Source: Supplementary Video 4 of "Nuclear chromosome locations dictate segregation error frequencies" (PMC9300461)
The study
The authors disturb mitosis in human cell lines and intestinal organoids in several ways, and use single-cell sequencing, FISH and live imaging to ask whether all chromosomes are equally likely to be segregated wrongly.

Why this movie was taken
It shows one way of disturbing mitosis, a low dose (48 nM) of nocodazole, which perturbs microtubule assembly. The cells are RPE1-hTERT, an untransformed diploid human line. They express fluorescently tagged histone H2B, which marks DNA (greyscale): the caption says H2B-mNeon, while the methods for this experiment say H2B-eYFP. There is a single panel and no untreated control in view. Imaging was by spinning-disk confocal with a 100x oil objective, nine z-slices 2 µm apart, every 3 min; how the slices were combined is not stated. The printed clock runs from 0 to 903 min. No scale bar is given.

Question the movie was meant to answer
How do chromosomes behave as cells go through mitosis in low-dose nocodazole, and what do the divisions and resulting nuclei look like?

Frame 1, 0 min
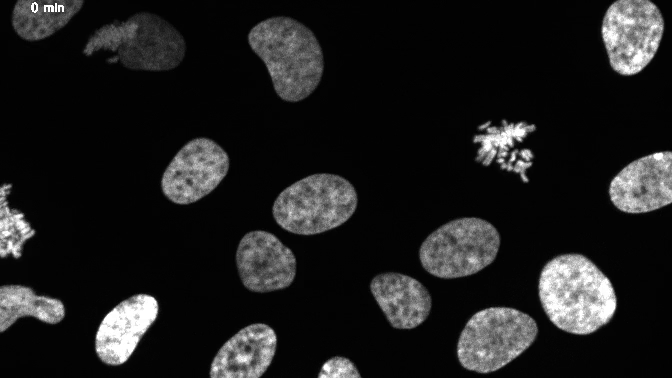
These are RPE1 cells growing as a flat sheet, seen only through tagged histone H2B, so chromatin is visible while the spindle, centromeres and cell borders are not. In a normal mitosis, spindle microtubules growing and shrinking at kinetochores pull every chromosome onto a metaphase plate. The spindle checkpoint delays anaphase until kinetochores are attached, but it detects missing attachments much better than merotelic ones, in which one kinetochore is held from both poles. Low-dose nocodazole dampens microtubule assembly without abolishing the spindle, so the test is whether cells still align their chromosomes, how long they wait, and whether they then leave some behind.

Most cells are in interphase, with smooth nuclei, textured chromatin and dark patches that are probably nucleoli. Three are in mitosis: one at the left edge, one whose chromosomes overlap a dim interphase nucleus, and one near the right. In the last, condensed chromosomes lie as separate rods in a loose, uneven cluster, with several off to one side, so it has no tight plate yet. That fits either ordinary prometaphase or drug-impaired congression; only its duration can tell. One left-edge nucleus is constricted into lobes, possibly from an earlier faulty division, though its history is unseen.

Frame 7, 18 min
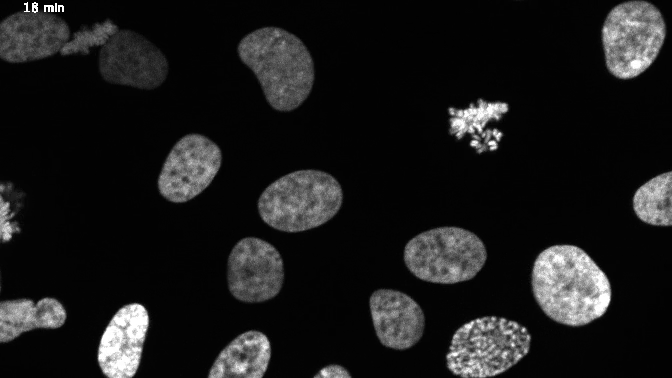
The prometaphase cell near the right is still failing to gather all its chromosomes. Most now form a rough plate, but a group stays on one side of it through all 18 min, shifting shape and ending as a small ring-like cluster. These are probably chromosomes held around one spindle pole, with sister kinetochores not yet bound from both ends. The absence of anaphase fits an active spindle checkpoint. The study's own vehicle-treated RPE1 cell goes from envelope breakdown to anaphase in about 40 min, so 18 min of waiting, with entry unseen, cannot yet tell drug-slowed congression from ordinary prometaphase.

The overlapping mitotic cell does better: the piece of chromatin set apart from its band is no longer separate after the first few minutes, and the band is now narrower and plate-like.

A lower-right nucleus has entered prophase, its chromatin condensing from about 6 min into coarse granules and threads inside a still smooth outline. The drug does not prevent mitotic entry, and this cell's mitosis can be timed almost from its start.

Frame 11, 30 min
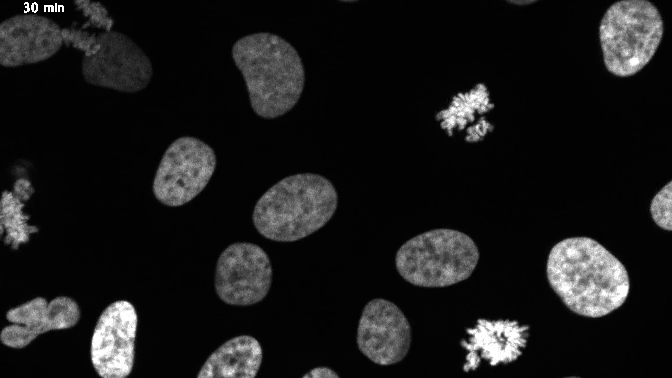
The first cell satisfies its checkpoint while its neighbours stay held. The mitotic cell overlapping the dim nucleus keeps its plate through 24 min, broadens by 27 min and has two separate chromatin bands by 30 min. This is anaphase: separase has presumably cut cohesin, and a working spindle is pulling sister chromatids apart despite nocodazole. Small chromatin pieces already sit on the inner side of one band, so some chromatids may be trailing.

The cell near the right has now spent over 30 min in mitosis. Its side group tightens into a clump outside the plate, as expected if the drug slows congression. The left-edge cell also has rounded chromatin clusters beside its chromosome mass, possibly held near a pole.

The prophase cell probably loses its nuclear envelope between 21 and 24 min, when its rounded outline breaks up. By 30 min its chromosomes form a prometaphase rosette, arms outward, with a few off to one side.

The lobed nucleus, now fully in view, has at least three lobes.

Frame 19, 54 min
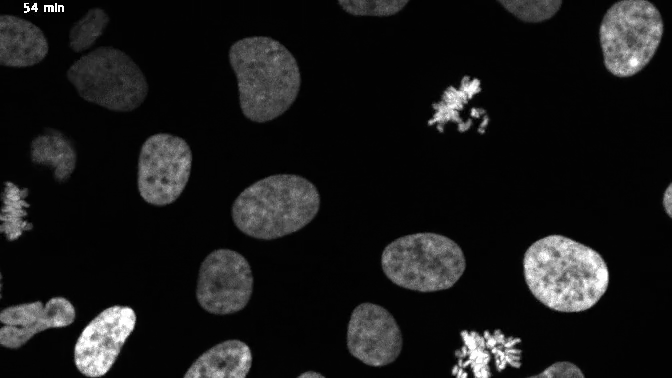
The first anaphase leaves chromatin behind. As its bands separate, small pieces stay in the middle at 33 and 36 min. One or more then sit beside one daughter from 39 to 45 min and merge with its edge by about 51 min. These are lagging chromosomes or fragments, probably held by merotelic attachments, which the checkpoint misses. By 54 min that daughter is a small, smooth-edged nucleus; its sister is hidden over the dim nucleus.

The cell near the right has been in mitosis for at least 54 min, longer than the study's untreated example. Its side group has loosened into a few separate chromosomes that change position without joining the incomplete plate. In U2OS cells, low-dose nocodazole slows spindle microtubule turnover and fixes chromosomes near the poles in premature end-on attachments [PMC8657032]; that could be happening here.

The prophase cell is about 30 min past envelope breakdown. Its rosette opens into a ring, then becomes a ragged, broken array rather than a plate.

The left-edge cell has a compact plate with no visible side clusters. The dim body above it has resolved into a crescent-shaped nucleus, so some of the chromatin I assigned to a pole may belong to another cell.

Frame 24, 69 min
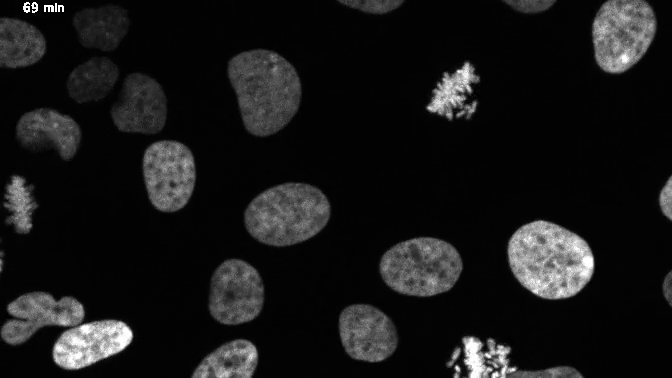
The surviving connections to the weakened spindles are still doing work: the cell near the right now draws its stragglers inward. Separate rods lie beside its plate at 57 to 60 min, but by 69 min only a small group remains against its edge. So some congression is occurring after all, slowly, and with no anaphase after at least 69 min.

The former prophase cell is going the other way. About 45 min past envelope breakdown, its chromosomes form a band beside a rosette at 60 min, then two parallel groups at 63 min. These merge into scattered rods, so this was not anaphase. A rosette around a pole, or extra poles, is possible, but the spindle is unseen and the field edge cuts the cell.

The left-edge cell keeps its plate without dividing; perhaps a few kinetochores still signal.

The earlier anaphase's second daughter has probably emerged from behind the dim nucleus. Both presumed sisters are similarly small, and the first has enlarged as its chromatin decondenses. No micronucleus is visible, but missegregation of single chromosomes would not show.

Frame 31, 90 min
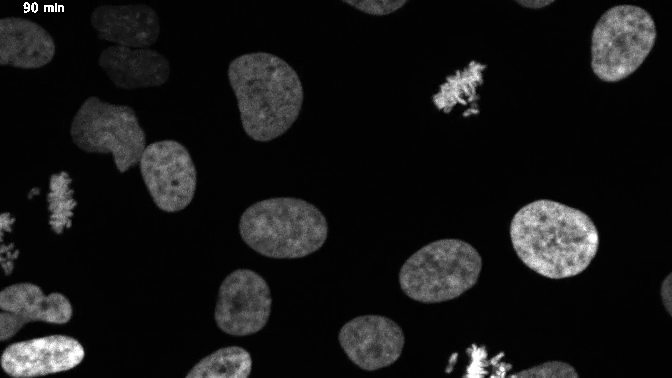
The checkpoint in the left-edge cell now has a likely visible cause. As the cell shifts into view, a small chromatin piece appears well to one side of its plate from 78 min and moves with it, staying about as far off through 90 min. This is probably one or a few chromosomes near a pole, so my earlier "no visible side clusters" reflected the field edge. One unattached kinetochore can be enough to delay anaphase. A neighbouring cell entering at the edge also has condensed, scattered chromosomes.

The former prophase cell, about 66 to 69 min past envelope breakdown, has gathered many chromosomes into a plate-like band, with groups left on both sides. This favours a bipolar spindle with chromosomes stranded toward each pole and weakens the extra-pole idea.

The near-right cell remains unaligned past 90 min: its stragglers come and go, and a small cluster ends outside the plate.

The presumed anaphase daughters have enlarged and lie side by side, as expected of nuclei re-entering interphase. From about 72 min the one that took in the trailing pieces carries a compact bright chromatin spot, so that material may not have decondensed with the rest.

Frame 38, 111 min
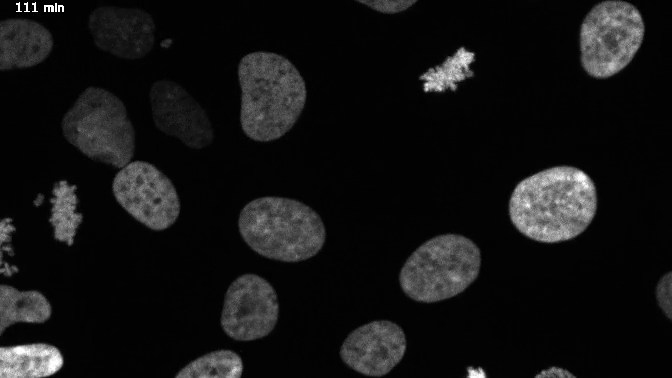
The near-right cell finally appears to gather all its chromosomes, showing that its drug-treated spindle can complete congression, only very slowly. Separate rods still lie beside the plate through 105 min, press against it at 108 min, and are absorbed by 111 min. Anaphase has not followed; the checkpoint probably needs time to switch off, or some kinetochores still lack stable attachment.

The left-edge cell keeps a plate with one small group stranded to the side for over 30 min, consistent with continued checkpoint signalling. The former prophase cell still has stragglers around 102 min, then mostly leaves the field.

The earlier anaphase has probably produced a micronucleus. The bright spot on the daughter that took in the trailing pieces reaches its margin by 96 min, bulges out by 102 min, and lies outside the nucleus by 105 to 108 min. The simplest account is that a lagging chromosome formed its own small nucleus, at first lying over or under the main one and then sliding clear. The two were not followed without a break, because the piece merged with the daughter's outline around 50 min.

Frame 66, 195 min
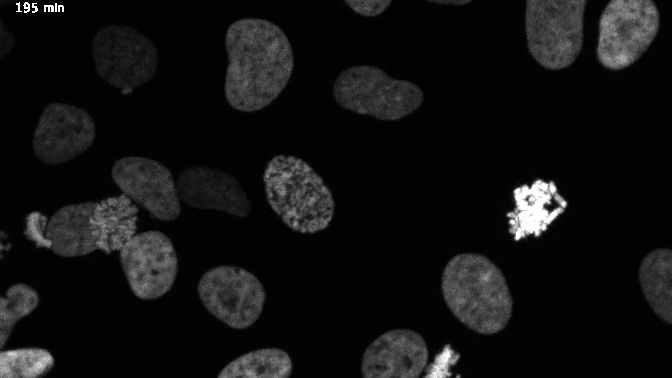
The near-right cell finally passes its checkpoint, but not cleanly. Its plate broadens at 126 min and by 129 min is two masses with small chromatin pieces stranded between them. These still trail at 132 min, hang from one daughter at 135 min and are drawn in by 138 min. They are probably merotelic chromosomes, which satisfy the checkpoint yet lag. In other work, low-dose microtubule drugs that thin kinetochore fibres make such chromosomes segregate less well [PMC5966435]. Two nuclei form by 153 min; the one still in view becomes waisted.

The left-edge cell keeps its plate and stray piece until 192 min. Its neighbour at the edge splits by 189 min, also leaving small pieces between its sisters. The curved band at 195 min is one of those sisters, so the rosette across the interphase nucleus is probably the left-edge cell turned end-on.

The brightest nucleus enters prophase by 168 min, has lost its envelope by 180 min and remains an open, disordered cluster at 195 min. The central nucleus is condensing too. At the lower edge the former prophase cell keeps a plate with a few stragglers, over 170 min into mitosis. The probable micronucleus persists beside its dim nucleus.

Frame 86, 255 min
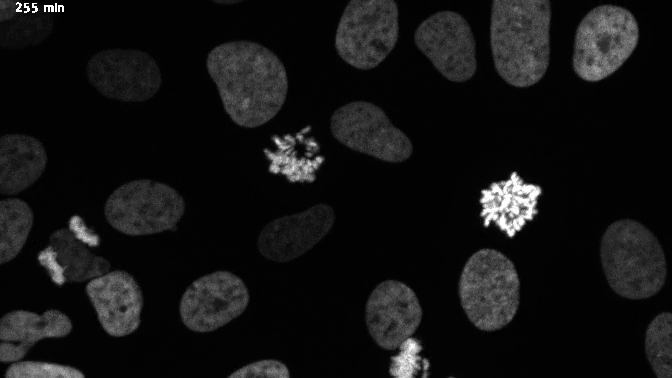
The left-hand mitotic cell recovers its last chromosome and divides. Its rosette turns into a narrow edge-on plate by 213 to 216 min, showing that it was a plate seen end-on. A small piece still lies beside it until about 225 min, and anaphase waits until that piece has joined. The plate holds without stragglers around 234 min and is two bands by 249 min, with nothing visible between them. Mitotic since at least 54 min, and probably since the start, this cell waited over three hours, as expected if the stray piece kept the checkpoint on.

Its neighbour's daughters are decondensing. A small chromatin body lies beside the one at the edge around 231 min, possibly a micronucleus from the pieces it left between sisters.

The brightest cell, some 75 min past envelope breakdown, draws in its few outlying chromosomes by 216 min and then keeps a rosette, either a face-on plate or an incompletely aligned array. The central nucleus loses its envelope by 204 min, and its chromosomes remain a ragged ring 50 min later.

The lower-edge plate persists, with chromosomes again stranded beside it by 255 min. The earlier probable micronucleus is last clear at about 237 min, perhaps then hidden by its nucleus.

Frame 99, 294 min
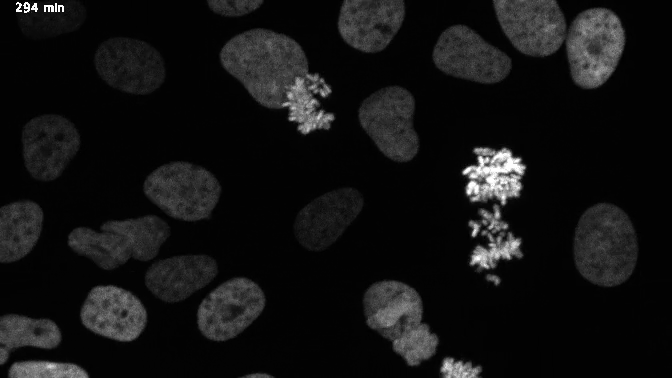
The lower-edge cell finally releases its checkpoint, but its sisters part with chromatin still between them. The plate broadens at 273 min and is two masses at 276 min, with thin strands reaching across the gap. By 279 min these are short projections on the facing sides, and by 282 min they are gone as the masses move apart and decondense. Late-resolving or merotelic chromatids would do this. The former prophase cell stayed at the field edge throughout, so this is very probably it, and mitosis lasted about 250 min against about 40 min in the study's vehicle-treated cell.

The left-hand anaphase exits less neatly. Its chromatin masses come together instead of staying apart, and form dim, folded, lobed chromatin by 294 min. These are probably two abutting or overlapping daughters; failed cytokinesis is possible, but cell borders are unseen.

A new cell condenses from 261 min, loses its envelope by 276 min and forms a ring. Within about 20 min it has a rough plate with a cluster stranded on one side and a small piece on the other, probably near opposite poles.

The brightest cell, at least 114 min past envelope breakdown, shows a broad, multi-row array, weakening my idea of a finished plate seen face-on. The central cell also remains ragged after 90 min.

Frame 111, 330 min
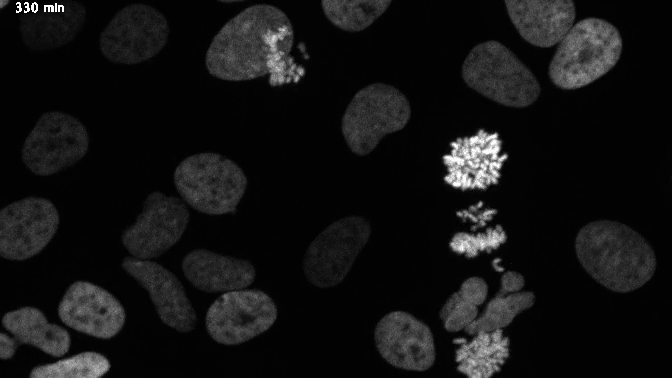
The recently entered cell has a spindle that aligns most chromosomes but cannot recover the rest. Some 54 min past envelope breakdown, its plate has tightened into a narrow band, while a cluster remains on one side and a small curved piece on the other. This is probably a bipolar spindle with chromosomes stranded near both poles, keeping the checkpoint on. The brightest cell, about 150 min in mitosis, still shows a broad rosette. The central cell, past two hours, draws its ragged ring into a band, but a small piece separates beside it by 312 min.

The left-hand anaphase products part into two nuclei, weakening my failed-cytokinesis idea. The lower-edge daughters also come apart from the overlapping nucleus: one is lobed, the other elongated with a round body at its end, either a lobe or a micronucleus. Since strands stretched between these sisters in anaphase, such shapes could reflect envelopes forming around unevenly delivered chromosomes.

A second arrested cell now moves in from the lower edge. It already lay beside the former prophase cell when that cell divided, so it is a different cell. By 327 to 330 min a single rod lies apart from its broad chromosome array.

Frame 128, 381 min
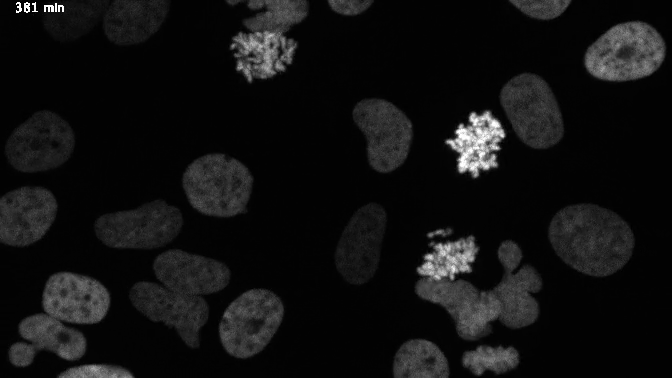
Two more cells leave mitosis, with different outcomes. The central cell loses its outlying piece by 342 min and begins anaphase by 360 min, about 155 min after envelope breakdown, but its chromatin parts into more than two groups: two main masses and a smaller third cluster, which at 363 min is strung by chromatin toward one of them. By 366 min there are three bodies. A third pole or a clump left off the plate could do this; the spindle is unseen. The large nucleus it overlapped enters prophase and breaks down by 372 min, scattering its own chromosomes.

The lower-edge cell divides cleanly instead. Its stray rod disappears into or behind the plate by about 350 min, and it has two well-separated bands with nothing between them by 366 min.

The recently entered cell shows rescue from both sides of its spindle. The small curved piece approaches the plate at 339 min and has merged by 348 min, while the opposite cluster dwindles to a few rods by 381 min. Those remaining probably sustain the checkpoint, 105 min into mitosis. The brightest cell stays arrested and ragged at about 200 min.

The round body on the earlier daughter stays joined by a narrow neck, favouring a lobe over a micronucleus.

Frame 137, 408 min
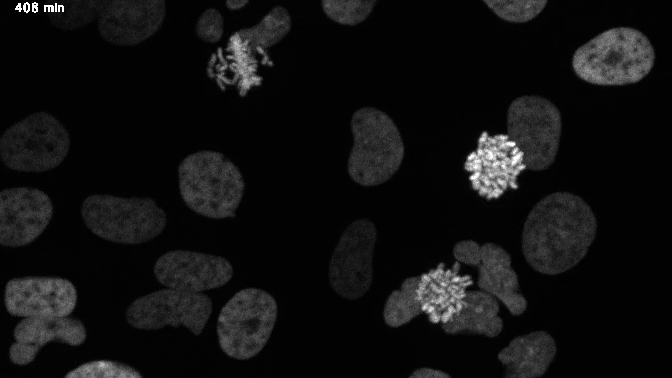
The newest mitotic cell builds a plate quickly but strands chromosomes on both sides of it. About 24 min after envelope breakdown, its scattered chromosomes have formed a narrow band with separate rods on each flank, still there at 408 min. This again suggests a bipolar spindle with some chromosomes held near each pole, so the drug-treated spindle biorients most kinetochores but misses a few.

In the cell about 130 min past breakdown, the last rods stay outside the plate through 384 min and are gone by 390 min, as the band broadens into a rosette. The spindle has probably tipped toward a pole-on view, so the rods may have joined the plate or simply be hidden against it. The brightest cell keeps its filled rosette, about 230 min into mitosis, without anaphase.

Failed nuclear rounding continues after exit: the lower-edge daughter decondenses into an indented nucleus. Beside the new plate, a small oval chromatin body now lies apart from an elongated nucleus. It probably comes from the central cell's division, which gave three chromatin masses, so it may be a small extra nucleus or large micronucleus, though overlap and the field edge break the link.

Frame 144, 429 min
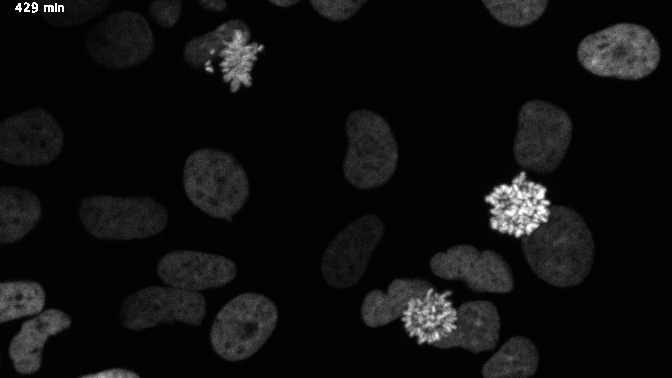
A drug-slowed spindle can still recover stranded chromosomes. In the newest mitotic cell, the rods flanking the plate dwindle from 411 min, and those on one side have largely joined or pressed against it by 429 min. A few small pieces remain on the other side about an hour after envelope breakdown. These probably began as chromosomes held near the poles and have been biorienting one by one; the last few could keep the checkpoint on.

The two older arrested cells do not progress. Both remain filled rosettes without anaphase, at about 150 and 250 min, so either some kinetochores still lack stable attachment or stragglers are hidden along the viewing axis.

Some misshapen daughter nuclei partly remodel after exit. The round end on one elongated nucleus broadens its neck as the whole nucleus becomes shorter, strengthening the case for a continuous lobe; the indented lower-edge nucleus also smooths. The oval body above the new plate stays separate, so a micronucleus remains possible.

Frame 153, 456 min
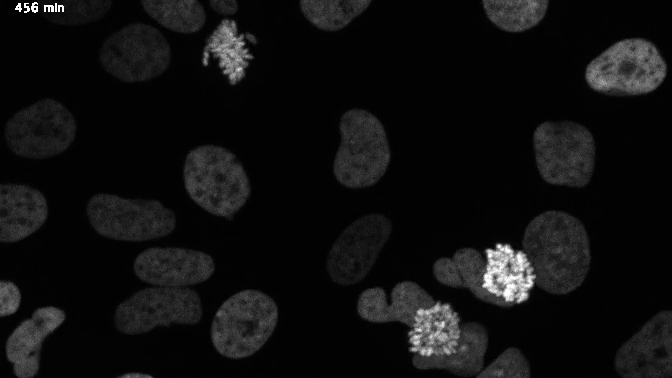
None of the three arrested cells satisfies its checkpoint, and biorientation still looks fragile. In the newest mitotic cell, about 84 min after envelope breakdown, rods on one side of the plate change distance and end close against its edge. A small piece now lies off the opposite side, visible by 450 min, so I overstated recovery there; chromosomes probably gain and lose attachments, or had been hidden against the plate.

The brightest cell, near 280 min in mitosis, shifts as a whole over the lobed nucleus while its chromosomes stay a compact, filled array. The cell probably moved or rolled rather than its spindle advancing. The other rosette, at about 180 min, also holds.

Misshapen nuclei do not simply round up: the three-lobed nucleus deepens its clefts from 438 min, before the brightest cell overlaps it, and its two-lobed neighbour develops a deeper notch. Cytoskeletal forces could be squeezing them. The small oval body above the new plate persists, still separate.

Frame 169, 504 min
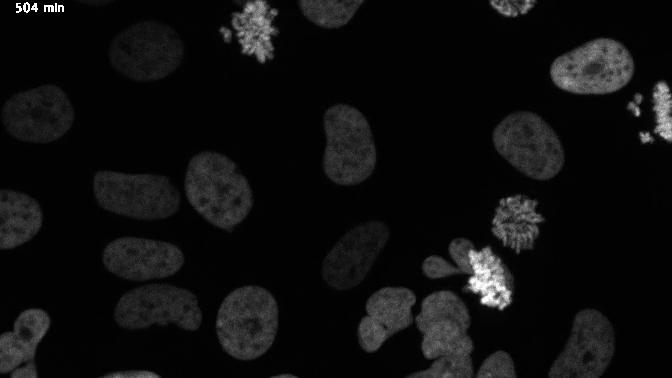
The lower rosette's cell finally divides, about 195 min after envelope breakdown, leaving chromatin outside. Its arms still radiate at 465 min and draw in at 468 min; by 471 min the chromosomes are a compact oval with small pieces beside it. At 477 min two masses overlap and by 480 min they have moved apart, so this is anaphase seen nearly end-on rather than slippage. The small pieces stay outside both masses until 486 min. By 504 min two rounded nuclei overlap there. The pieces could be chromosomes near a pole when the checkpoint switched off, or laggards seen end-on.

The brightest cell's rosette has turned into a tilted, thick band with at most a small nub at its edge, so most chromosomes are aligned after all, yet at roughly 325 min there is no anaphase. The upper cell, at about 130 min, keeps a cluster stranded on one side, while the opposite piece has joined the plate or become hidden. A cell entering at the right edge likewise has two groups beside its plate.

The large nucleus beside the brightest cell condenses, breaks down by about 489 min and gathers into a rosette within 15 min. The three-lobed nucleus draws one lobe onto a thin neck, consistent with continued mechanical strain.

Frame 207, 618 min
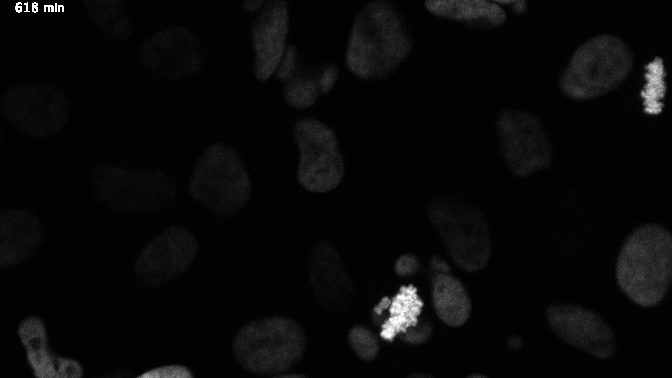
The upper cell passes its checkpoint cleanly but builds abnormal nuclei. Its plate splits at 534 min, about 160 min after envelope breakdown, and is two compact masses with nothing between them at 537 to 540 min. Both decondense into lobed nuclei; by 591 min one daughter is waisted, and by 618 min the other looks like several bodies, though the focus has shifted upward. Envelopes probably formed around unevenly clustered chromosomes.

The right-edge cell recovers its stragglers: the groups beside its rotating plate dwindle to one piece by 600 min and are gone by 618 min, without anaphase. The brightest cell, near 440 min in mitosis, has a small piece outside its plate at 522 min that draws in by 591 min, but a cluster lies apart from 612 min. Unstable attachment could explain this, as could cohesion fatigue during long arrest.

The dimmer rosette travels to the lower edge and turns edge-on as a plate, so most of its chromosomes were aligned; it leaves the field still mitotic. The three-lobed nucleus stretches one lobe until it looks separate. A small round body, first seen beside the lower rosette's daughters at about 510 min, stands alone by 591 min. It is probably a micronucleus from the pieces left out of that division.

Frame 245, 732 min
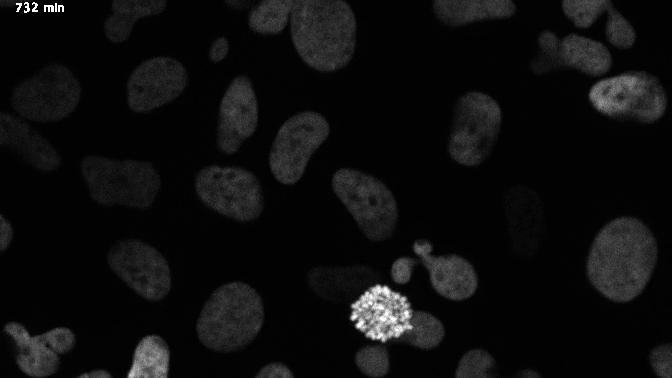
The right-edge cell passes its checkpoint soon after its last straggler joins the plate, yet still segregates imperfectly. At 627 min, at least 150 min after it came into view, its sisters are two bands with chromatin stretched between them; by 630 min the gap is clear. A merotelic or late-resolving chromatid would do this, and the checkpoint does not stop it. By 657 min the chromatin is decondensing into lobed bodies beside an overlapping interphase nucleus. Full alignment therefore guarantees neither a clean anaphase nor smooth nuclei.

The brightest cell remains arrested some 550 min after envelope breakdown. Its outlying piece becomes a short arm on the plate by about 636 min and is then absorbed or hidden as the array rounds into a broad disc of short, separate rods and dots. This could be a plate seen face-on, with chromosomes hypercondensed by long arrest; some sisters may have separated through cohesion fatigue, but centromeres are unseen.

With better focus, a thin tether joins the three-lobed nucleus to the lobe I thought looked separate, so that lobe is probably still connected. Its persistence suggests chromatin still spans the stretched neck.

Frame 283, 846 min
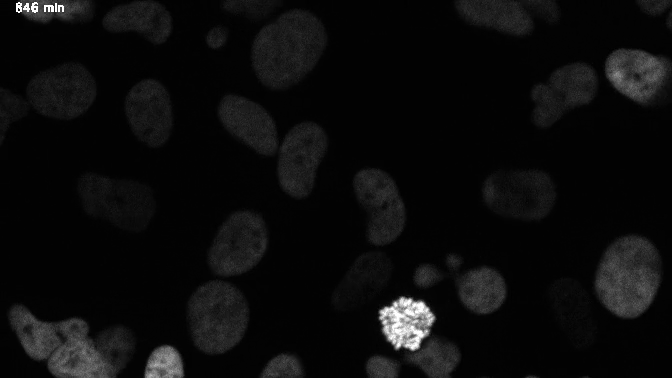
The brightest cell still cannot satisfy its checkpoint, or at least cannot act on it, about 665 min after envelope breakdown. Its chromosomes stay packed in a broad disc of short rods and dots that changes outline and ends slightly smaller, without splitting or decondensing, so neither anaphase nor slippage has occurred. Enough cyclin B probably persists to hold mitosis. Continued compaction or a tilt of the array could explain the shrinkage.

Nuclear shape remains mechanically labile. The three-lobed nucleus's main body rounds up by 828 min as its connections to the two small lobes thin and fade. By 846 min the lobes look almost detached, though a tether may be too faint or out of focus to see. A neighbouring bean-shaped nucleus notches and then becomes waisted, whereas an elongated one above it absorbs its terminal bulge and smooths into an oval. Shape alone therefore does not prove missegregation.

No other nucleus in clear view enters mitosis. In other work, RPE1 daughters of prolonged mitoses often arrest through p53, but this interval is too short to test that.

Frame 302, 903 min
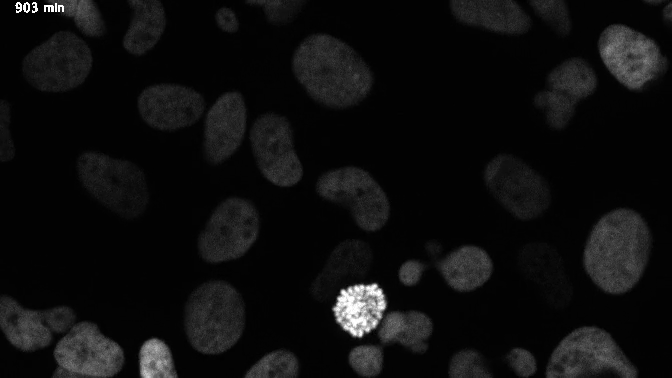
The brightest cell ends the movie still locked in mitosis, about 720 min after envelope breakdown. Its chromosomes move with the cell and settle into a rounder disc of short rods and dots, with no split, outlying group or decondensation. Continued checkpoint signalling is the likeliest cause, but damage from such a long arrest could also prevent a normal exit. Other cells here escaped after roughly 2 to 4 hours, so the same dose affects cells very unevenly.

The three-lobed nucleus is still connected: its main body is drawn into a teardrop by 864 min, pointing along a faint bridge toward the small lobes. This corrects my "almost detached" reading and suggests cytoskeletal pulling on a continuous envelope. The bean-shaped nucleus bends further, and the one beside the arrested cell constricts into lobes.

Overall, these drug-treated spindles mostly align chromosomes slowly, strand a few outside the plate, often leave chromatin trailing in anaphase once the checkpoint is satisfied, and often yield misshapen nuclei. Without centromere or chromosome labels, the movie cannot say which chromosomes missegregate.

